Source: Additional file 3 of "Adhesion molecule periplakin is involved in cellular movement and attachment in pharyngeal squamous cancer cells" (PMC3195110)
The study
The authors transfect D562 cells, a human hypopharyngeal squamous carcinoma line, with siRNA against PPL or with a control siRNA, and examine growth, cell cycle, attachment to matrix and movement.

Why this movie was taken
It is the control half of a pair; the cells here received control siRNA (elsewhere in the paper the control is GL2, against firefly luciferase), and Additional file 4 shows cells given PPL siRNA. Closing of a scratch wound can depend on both proliferation and migration, so separately seeded cells were filmed to follow their movement directly. Cells were reseeded on glass-bottomed dishes 24 h after transfection, incubated another 24 h, then filmed at 37°C and 5% CO2. Single panel, greyscale transmitted-light view, no fluorescent marker. One frame every 5 min for 24 h (290 frames). No clock or scale bar is visible in the first and last frames.

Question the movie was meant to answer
How do control siRNA-treated D562 cells move, and how far do they travel, over 24 h?

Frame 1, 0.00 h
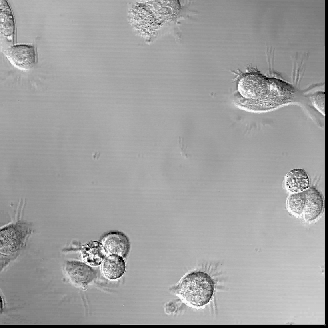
D562 cells are squamous carcinoma cells that crawl by pushing out actin-driven lamellipodia, gripping the matrix through integrins and pulling the rear forward with actomyosin. Periplakin, a plakin, is known to link keratin filaments to desmosomes and the cell membrane, so it could tie the cytoskeleton to adhesion and movement. Control siRNA should leave periplakin in place, and these sparsely seeded cells have open substrate to cross, so the movie sets the baseline for travel without a wound edge or crowding; periplakin itself is not visible.

About two days after transfection, the cells are attached but unevenly spread, as singles and small clusters. Many have thick, rounded bodies fringed by fine, straight fibres reaching the substrate. These are probably retraction fibres left as margins pulled back, though some may be filopodia. The elongated cell or tight pair in the close-up has a broad end with short spiky protrusions and a narrow process reaching a neighbour, suggesting polarity, but one frame cannot give its direction. The smooth, round paired cells may be dividing, newly divided or loosely attached. A coarsely granular, vacuolated cell in one cluster may be degenerating, but texture alone cannot show that. Speed and persistence cannot yet be judged.

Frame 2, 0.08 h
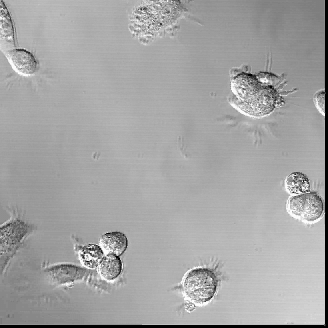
The elongated cell or tight pair has let go at its narrow end and pulled it in within five minutes, faster than these bodies are crawling. The process and its link to the neighbour are gone, and the body is shorter and thicker, with fine strands and small blebs at the retracted end. This fits adhesions releasing under actomyosin tension, with blebs probably forming where pressure lifts membrane off the cortex. The body shifted only slightly away from the neighbour while substrate debris stayed put, so this is mostly recoil, not yet travel.

On its lower side the margin advanced a little and its fringe of fibres reaches farther out. That suggests some fibres are protrusions, so my retraction-fibre reading was too broad for this side.

The flat cell beside the lower cluster stretched away from it, while its round neighbours barely moved. The solitary cell lost its pointed corner and rounded further, and a faint line now crosses part of it, so it may be two joined cells rather than one entering mitosis.

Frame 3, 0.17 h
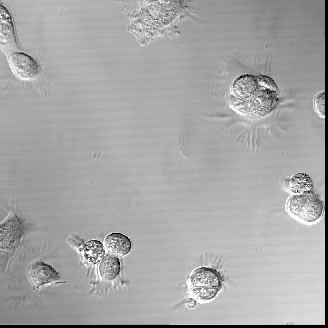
The flat cell beside the lower cluster has made the first clear crawling step. It has released its end nearest the cluster and contracted into a compact fan, leaving a thin tail pointing back. Its broad front gained ground on the far side too, so it really moved, by somewhat less than a body length in five minutes. Rear adhesions probably gave way under actomyosin tension while the front held, so this burst may overstate its sustained speed.

Its former neighbours stay together, but the coarsely granular one has spread a flat protrusion outward, which weakens my degeneration reading. The lower round cell stretched toward its substrate fibres.

The body that recoiled earlier has lost its blebs and rounded up, with fibres nearly all round. Boundaries now divide it into about three parts, so it is probably a compact cell group. The "solitary" cell likewise shows a straight partition: probably two tightly joined cells, perhaps recent daughters, although no furrow was seen closing.

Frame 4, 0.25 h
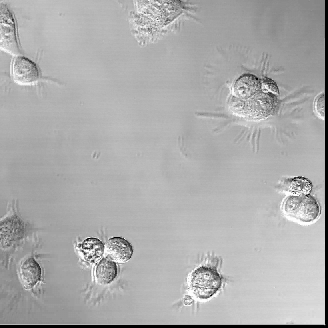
The flat cell that stepped away from the lower cluster has kept going the same way, by about half its current width. Its tail has been pulled in and its rear margin moved farther than its front, so the fan narrowed into a spindle. A second interval in one direction suggests short-term persistence, with rear contraction still contributing much of the displacement.

Its former neighbours stay together. The granular cell has withdrawn its flat protrusion to a ruffled margin close to the body, so that extension was a brief, failed probe rather than the start of a step. In the right-hand pair, the other granular cell is now doing the reverse, pushing a flat lobe over open substrate, so granular cells here can still protrude.

The compact group has lengthened fibres on several sides while its bodies stayed nearly in place, supporting active protrusion; pulling in many directions probably gives little net travel.

The straight partition in the "solitary" cell is fainter but still crosses it, so two joined cells remain the better reading. The larger body of the right-hand pair again shows the two lobes and boundary present from the start, so it is probably two cells pressed together rather than one newly dividing.

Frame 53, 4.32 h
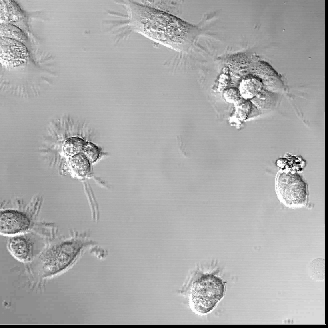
D562 cells now regroup and divide as well as travel. The lower trio did not move off as a unit: its largest round cell stayed behind and flattened, while its granular cell appeared to split in two near 1.1 h, which argues against my degeneration reading. One granular product joined two cells at the left margin, and from about 3.2 h these three climbed together, nearly four cell diameters in fifty minutes, before pausing. Cells can therefore travel fast in company. As the cluster's body now draws up, the ends of long trailing fibres hold roughly in place, so these are mainly retraction fibres on lasting adhesions.

The "solitary" pair has barely moved and showed its partition clearly shortly before this frame. The right-hand smooth body kept two lobes for most of the interval, again fitting two joined cells; its granular neighbour has become lobed and shrunken within half an hour, but its fate is unclear.

On the compact group a cell stood as a smooth sphere from about 3.2 h, then at about 4.1 h split within ten minutes into two larger bodies and a smaller one, while one daughter blebbed. This is cytokinesis, apparently three-way. In other cells, focal adhesions disassemble at mitotic entry to allow such rounding (PMC9106588).

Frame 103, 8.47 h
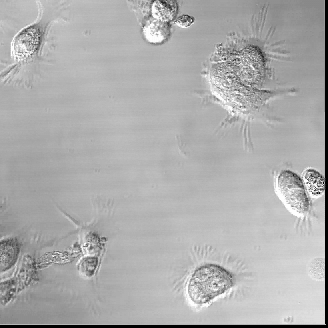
In the lower group, D562 cells are pulling on an old link rather than making a new one. A crinkled membrane strand was first drawn out near 4.7 h, when the climbing trio split. One spindle-shaped cell trailed it for the next two hours, and two cells that came in from the left edge at about 6.2 h then joined it. The stretched group snapped together within five minutes near 8.0 h, and over the last fifteen minutes one cell crawled away from its two rounded partners, stretching what is apparently the same strand again. Persistent cell-cell adhesion probably holds it; periplakin-linked desmosomes are one candidate.

Near the upper left edge, a single cell advances behind a fibre-fringed front and trails a long tail, moving in a quick step and then almost pausing, so travel remains intermittent.

The compact group's new daughters have flattened back into it, leaving a broad, granular sheet nearly in place; only a small crumpled body left, near 7.5 h, and stuck to the upper cluster. There a large sphere resolved into two equal spheres by 8.1 h, another probable division. The right-hand granular cell is compactly oval again, so its shrinkage was reversible, and its smooth partner shows a clear transverse partition, supporting two cells.

The "solitary" pair spread to the lower edge of view and returned, so its small net displacement hides an excursion.

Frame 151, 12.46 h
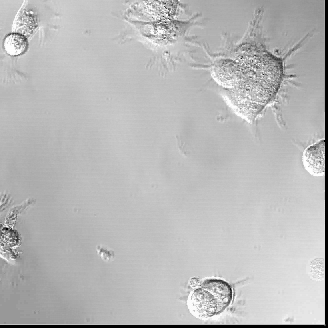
D562 cells are now testing their contacts and mostly giving them up. The right-hand pair and its granular companion held nearly still until about 11.4 h, then moved about one pair-length together in the next hour, turning so that the companion lies below. The pair was then linked to the compact group by a long fibre bundle. As the pair crawled off, the link stretched and kinked, then parted within five minutes, leaving a shortened stub on the group. Traction probably overcame a weak attachment, whether to the neighbour or the substrate.

The compact group has thickened into a lobed mound and barely moved, perhaps because its cells pull outward against one another. In the upper cluster, the two spheres that appeared near 8 h put out fibres from about 8.9 h and have spread again, as daughters leaving mitosis would.

The "solitary" pair again shows a clear partition, supporting two joined cells. At upper left, a bright, crumpled mass that entered near 11.1 h has resolved into a smooth, round cell beside a spread neighbour, so a crumpled outline is reversible here too. The round cell shifts back and forth, suggesting loose attachment; mitotic rounding remains possible.

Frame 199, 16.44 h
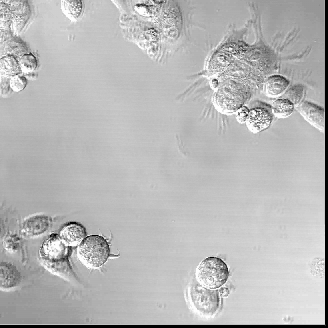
D562 cells now gather and divide, so my "mostly giving up" contacts was too broad. The right-hand pair and its granular companion slipped to the edge of view, came back from about 13.4 h and attached to the compact group by about 14.3 h. They are the source of the rounded and granular cells now beside it. One of the pair, already a sphere, split into two equal spheres within five minutes at 14.8 h, the clearest division so far.

At lower left, a sphere that came in alongside a flat neighbour divided the same way at about 15.7 h. Its two daughters and a neighbour that rounded up afterwards now adhere in a chain. Beneath them a flat cell has spread from a thin margin into a tailed spindle within about ten minutes, while the chain bends but holds; its traction may be doing the bending.

A single cell that left this group near 14.7 h has crawled back toward the chain, covering nearly a body length in five minutes, then slower steps, turning as it came. Contact is not yet clear.

The "solitary" pair is plainly two cells: one flat, the other a sphere for about two hours without dividing, so it may be held in mitosis or simply poorly attached. Both births and arrivals now raise the cell number.

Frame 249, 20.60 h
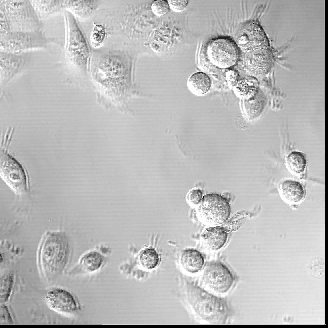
D562 cells now move as much by pulling on one another as by crawling freely. The lower-left chain travelled as a unit, more than four cell diameters in about seventy minutes, probably towed by its flat cells. It gained another sphere near 17.4 h, probably by division, and met the "solitary" pair by 17.7 h, forming the chain of rounded cells joined to flat ones that now stands there. A small cell crawled off it, about one diameter in fifteen minutes, drawing out a fine strand. Within the last five minutes the strand disappeared, leaving a short fragment, and the chain's largest round cell jumped about half a diameter the opposite way. This suggests the strand carried tension and the cell recoiled when it parted. The jumping cell is the old pair's sphere, still undivided after more than six hours of rounding.

On the compact group, a large sphere has stood since about 19.8 h and showed a straight bar across it at 20.4 h, fitting a metaphase plate. The group keeps its place, but a flat cell below it retracted from a thin fan to a compact oval.

At the right, a cell rounded up and travelled inward, slowing as it met an oval cell that shifted toward it, its trailing fibres pointing back along its path.

Crowding now makes this less purely a test of separate cells.

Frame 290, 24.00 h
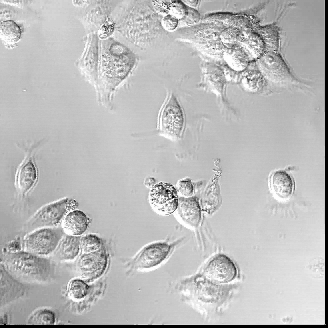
D562 cells end the day moving in short, repeated cycles of release, rounding and respreading, while others divide and one probably dies. At the left, a long spindle touching the lower cluster let go, collapsed into a sphere within five minutes, then re-elongated at nearly a right angle over the next ten. Adhesion loss under actomyosin tension probably erased its polarity. Below the compact group, a round cell fanned out in five minutes, then drew back against the group; with the spindle, it shows that rounding need not mean mitosis or death.

The compact group's sphere split at 20.8 h, and two more of its round cells split at about 21.5 and 22.2 h, so births enlarge it; the lower-left cluster grew largely as cells crawled in from the edge. At 21.0 h the long-rounded, undivided sphere in the central chain turned coarsely granular and threw out a bright blister within ten minutes. It has stayed granular since, so it probably died.

At the right, one cell has circled nearly in place: about four and a half loops in three hours, one every 40 minutes, always in the same sense. Its path is nearly eight body diameters, its net shift under half of one. A kite-shaped cell instead crept through open substrate. This control baseline is active but intermittent, shaped by adhesion to neighbours; periplakin's role needs the knockdown comparison.

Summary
D562 cells move by fitting crawling, sudden contraction and adhesion to neighbours together, and they divide while doing so. Fronts probably advance by actin-driven protrusion, while rear release under actomyosin tension gives the fastest steps. By 0.08 h a narrow process had let go and recoiled, and between 0.08 and 0.17 h a flat cell released its rear and contracted into a fan. Near 4.3 h, trailing fibres stayed put as bodies moved away, marking retraction fibres, though other fibres were protrusive.

Groups re-form rather than simply disperse. The first lower trio broke up by about 2 h, and one of its cells joined others to climb as a new trio. The right-hand pair was nearly still from about 5.5 to 10 h, broke a link to the compact group near 12.4 h, then came back and attached to it by 14.3 h. The compact group stayed within about its own width throughout.

Round cells divided at about 4.1 h (apparently three ways), by 8.1 h at the upper cluster (probable), and at 14.8, 15.7, 20.8, 21.5 and 22.2 h, with less certain cases near 1.1 and 17.4 h. Other cells rounded and respread within minutes without dividing. Bodies in view roughly doubled, by births and by cells crawling in. One sphere, round for nearly seven hours, probably died at 21.0 h.

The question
The movie answers partly. Control cells move in bursts separated by pauses, with turns, and being in a group does not by itself slow them. A flat cell covered about one body length in its first ten minutes; a trio moved nearly four cell diameters in fifty minutes before 4.0 h; a chain moved more than four in seventy minutes after 16.4 h. In contrast, the compact group barely left its place, and a single cell ran nearly eight diameters of path from 20.9 to 24 h for a net shift under half a diameter, so path and net distance can differ greatly. Full 24 h distances cannot be given for most cells, because they leave view, and no scale is shown. In the companion knockdown field, cells overlapped their own area of an hour earlier by about 72%, against 47% here. This fits less movement without periplakin, but it is one field each, with different cell numbers. In oesophageal carcinoma cells, adding periplakin slowed wound closure instead (PMC4380967), so the effect may depend on cell line.

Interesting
1. A single cell circles in place. From 20.9 h it made about four and a half loops in one sense, one every 40 minutes. This could reflect a protrusion that travels steadily around the cell edge. The looping is measured; its cause is a guess, and it is one cell. Image a RhoA biosensor and actin with and without ROCK inhibition, and score many isolated cells for direction.

2. Rounding has several outcomes. Some spheres divide, others respread in minutes, and one stayed round from about 14.2 h until it turned granular and blistered. A failed mitosis would explain the last, and one earlier division was apparently three-way, so spindle faults are possible. Confidence is low without labels. Image DNA, tubulin and a dead-cell dye, with untransfected cells to test for transfection stress.

3. Intercellular strands seem to carry tension and last for hours. Around 20.6 h a strand disappeared as a round cell jumped the opposite way, and apparently one crinkled strand was stretched and folded from 4.7 to 8.5 h. Confidence is moderate, since active contraction could coincide. Cut strands by laser, measure recoil, and label keratin, desmoplakin and periplakin.

